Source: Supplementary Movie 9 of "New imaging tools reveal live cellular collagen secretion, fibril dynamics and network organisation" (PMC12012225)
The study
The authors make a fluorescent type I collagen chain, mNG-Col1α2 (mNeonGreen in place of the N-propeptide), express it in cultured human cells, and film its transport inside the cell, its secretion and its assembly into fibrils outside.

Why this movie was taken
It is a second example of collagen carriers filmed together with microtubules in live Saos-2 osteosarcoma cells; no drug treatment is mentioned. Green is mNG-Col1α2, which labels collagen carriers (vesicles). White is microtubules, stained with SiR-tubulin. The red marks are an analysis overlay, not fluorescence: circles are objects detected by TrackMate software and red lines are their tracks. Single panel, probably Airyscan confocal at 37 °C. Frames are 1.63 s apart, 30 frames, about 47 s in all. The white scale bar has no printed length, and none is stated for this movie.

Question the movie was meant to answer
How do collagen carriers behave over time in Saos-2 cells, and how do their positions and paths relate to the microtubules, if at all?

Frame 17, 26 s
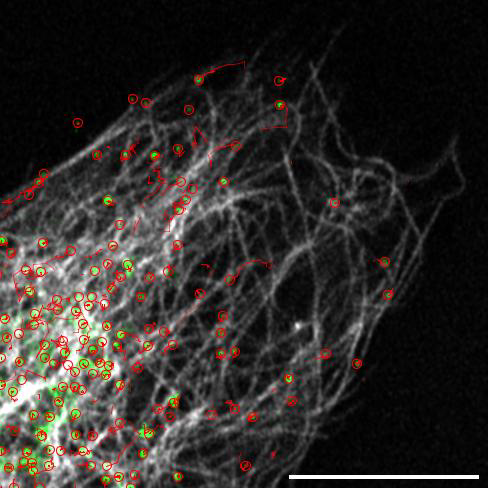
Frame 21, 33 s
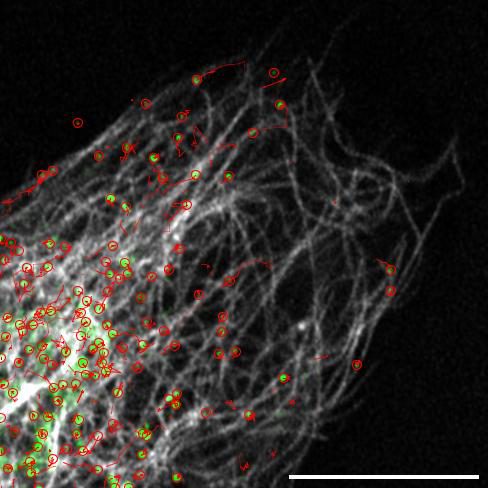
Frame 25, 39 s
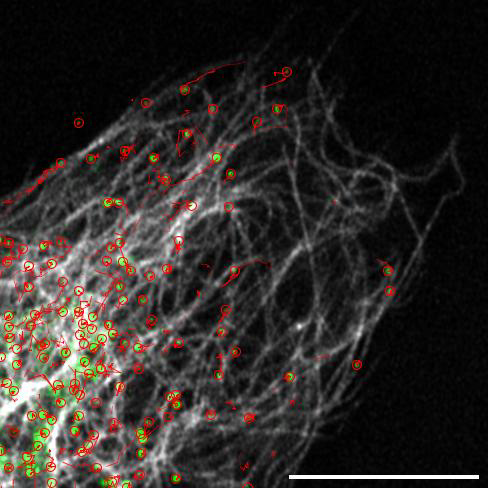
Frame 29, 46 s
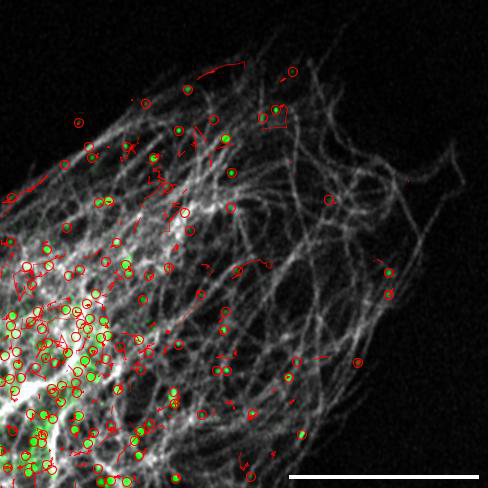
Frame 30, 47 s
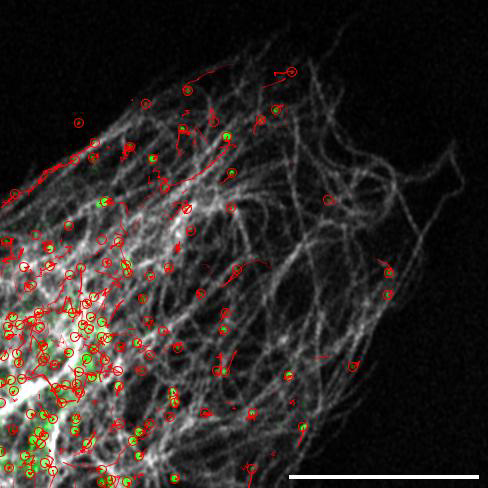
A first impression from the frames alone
A carrier moves up to a long-parked carrier at the margin and stays beside it at a steady spacing. Seen: one carrier is parked at this edge throughout. A second, detected only intermittently nearby before, is tracked from about 21-23 s, becomes clearer in mNG, advances to the edge by about 31 s and then stays a short, nearly constant distance from the first until 47 s. Neither disappears. Inference: both may be held at a cortical capture or docking site, or at a filament junction. A stop of over 15 s without signal loss would be docking or tethering without full release. The notes do not describe this arrival.

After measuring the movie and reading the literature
A collagen carrier creeps beside a parked one
Near the edge of one bone-tumour cell, a faint collagen-carrying vesicle brightened, crept about 0.9 µm and stopped about 1.1 µm from a parked vesicle, but vesicles in this movie stop close to another no more often than random placing predicts.

Docking cannot be tested in this movie: it has no membrane or cortical marker, no TIRF and no release event. The tests that could be run do not support a shared site.

The event itself is real, once in one cell. One carrier stays near the right margin in 30 of 30 frames, sliding about 0.4 µm. A second, faint carrier sits about 2 µm away near the outer end of a short curved filament; it is ringed in frames 4-5 and visible by eye in the unringed early frames. Between frames 15 and 20 it moves 16 pixels, about 0.86 µm if the unlabelled bar is 10 µm. It then stays about 1.1 µm from the first until the movie ends. Its green signal rises several-fold between frames 15 and 17 and persists; neighbouring microtubules shift by at most 0.6 pixel.

Timing needs care. Frames 14 and 15 are one raw image. File order suggests a 0.41 s interval, but the pace of microtubule change compared with MOESM13 favours 1.63 s.

Is stopping beside another carrier special? Among 12 carriers that travelled at least 0.5 µm and then parked, 4 stopped within 1.2 µm of another; random points would do so 39% of the time. Steady spacing is not special either: 31 of 341 distant pairs are as steady, and 44 of 61 tracks hardly move. Many carriers are also still after colchicine, so stillness alone does not show docking.

Two results point the other way. In the sparse right margin, which holds only three carriers, the random rate is 14%, so this single case is mildly unusual locally. The ring centres also stepped together in y (0.63-0.80), but the green spots did not (0.18, p 0.32; -0.37 in x, p 0.84), so I give that little weight.

My reading, an inference at about 80%, is a short transport step and an ordinary pause, with the neighbour there by chance and the brightening due to entering focus. Whether a motor or a moving microtubule carried it is untested, because the overlay hides the filament.

The source paper reports HT1080 carriers pausing about 33 s at the membrane before release, and its Fig. 4B shows this pair's late overlay without comment. Pauses at microtubule ends, release hotspots and immobilisation at LL5β sites are known. What remains is one unremarked Saos-2 example.

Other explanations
1. Capture at one shared docking site or filament junction (about 10%). For: near the margin (0.8-1.0 µm from the microtubule-defined edge), no signal loss, 14% local chance, and the paper's membrane pauses of about 33 s. Against: arrivals no more clustered than random, 4 of 12 against 39%; no joint stepping of the green spots; carrier 1 slides about 0.4 µm; the movie ends during the stop.

2. Carrier moved by a bending or shrinking microtubule, not along it (about 10%). For: about 0.1 µm/s is slow, and the stub is no longer clear in its old place after frame 18. Against: overlay and compression blocks hide the filament, so this is not measurable.

3. Tracking or noise artefact, under 2%: the green spot itself moves.

4. Drift with the cell edge: excluded for the arrival (16 px against <=0.6 px).

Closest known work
Nearest: PMC12012225 (source, passages read): same reporter; carriers stop at the membrane about 30 s before release. Differs: HT1080 by TIRF, ends in a burst. Left as new: only one Saos-2 example of a stop near another parked carrier.

PMC7873188 (passages read): synaptic vesicle precursors pause at microtubule ends until they transfer to a neighbour, in C. elegans axons. Resembles the wait near a filament end; different cargo and cell.

PMC6605799 (passages read): collagen X and other cargos released at hotspots near focal adhesions in HeLa, with microtubule tracks reused by successive carriers. Differs: release sites and adhesions were marked.

PMC5399970 (review, passages read): Rab6 vesicles immobilise and fuse at LL5β sites; ELKS depletion accumulates vesicles at the periphery. Not collagen I.

PMC7710357 (opened with search words; abstract): Rab6 vesicles carried to microtubule plus ends; no passage on pre-fusion pauses found.

PMC5482975 (abstract only): filament architecture makes vesicles pause.

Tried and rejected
Drift as the cause of the arrival. Steady spacing as evidence of a shared site. Joint jitter as evidence of a shared support: ring centres gave r 0.63-0.80, green centroids gave 0.18 and -0.37, not significant. Clustering of arrivals: 4 of 12 against 39% at random; this test is small, uses one cell, has no independent validation on a known cluster, and its random area includes the denser cell body side. Cross-movie pair counts in a check used a permissive threshold (about 100 detections per frame in the main movie, probably including duplicate rings) and are not used. Carrier 2's intensity in unringed frames could not be measured; the peak search lost it. First script failed on an import.

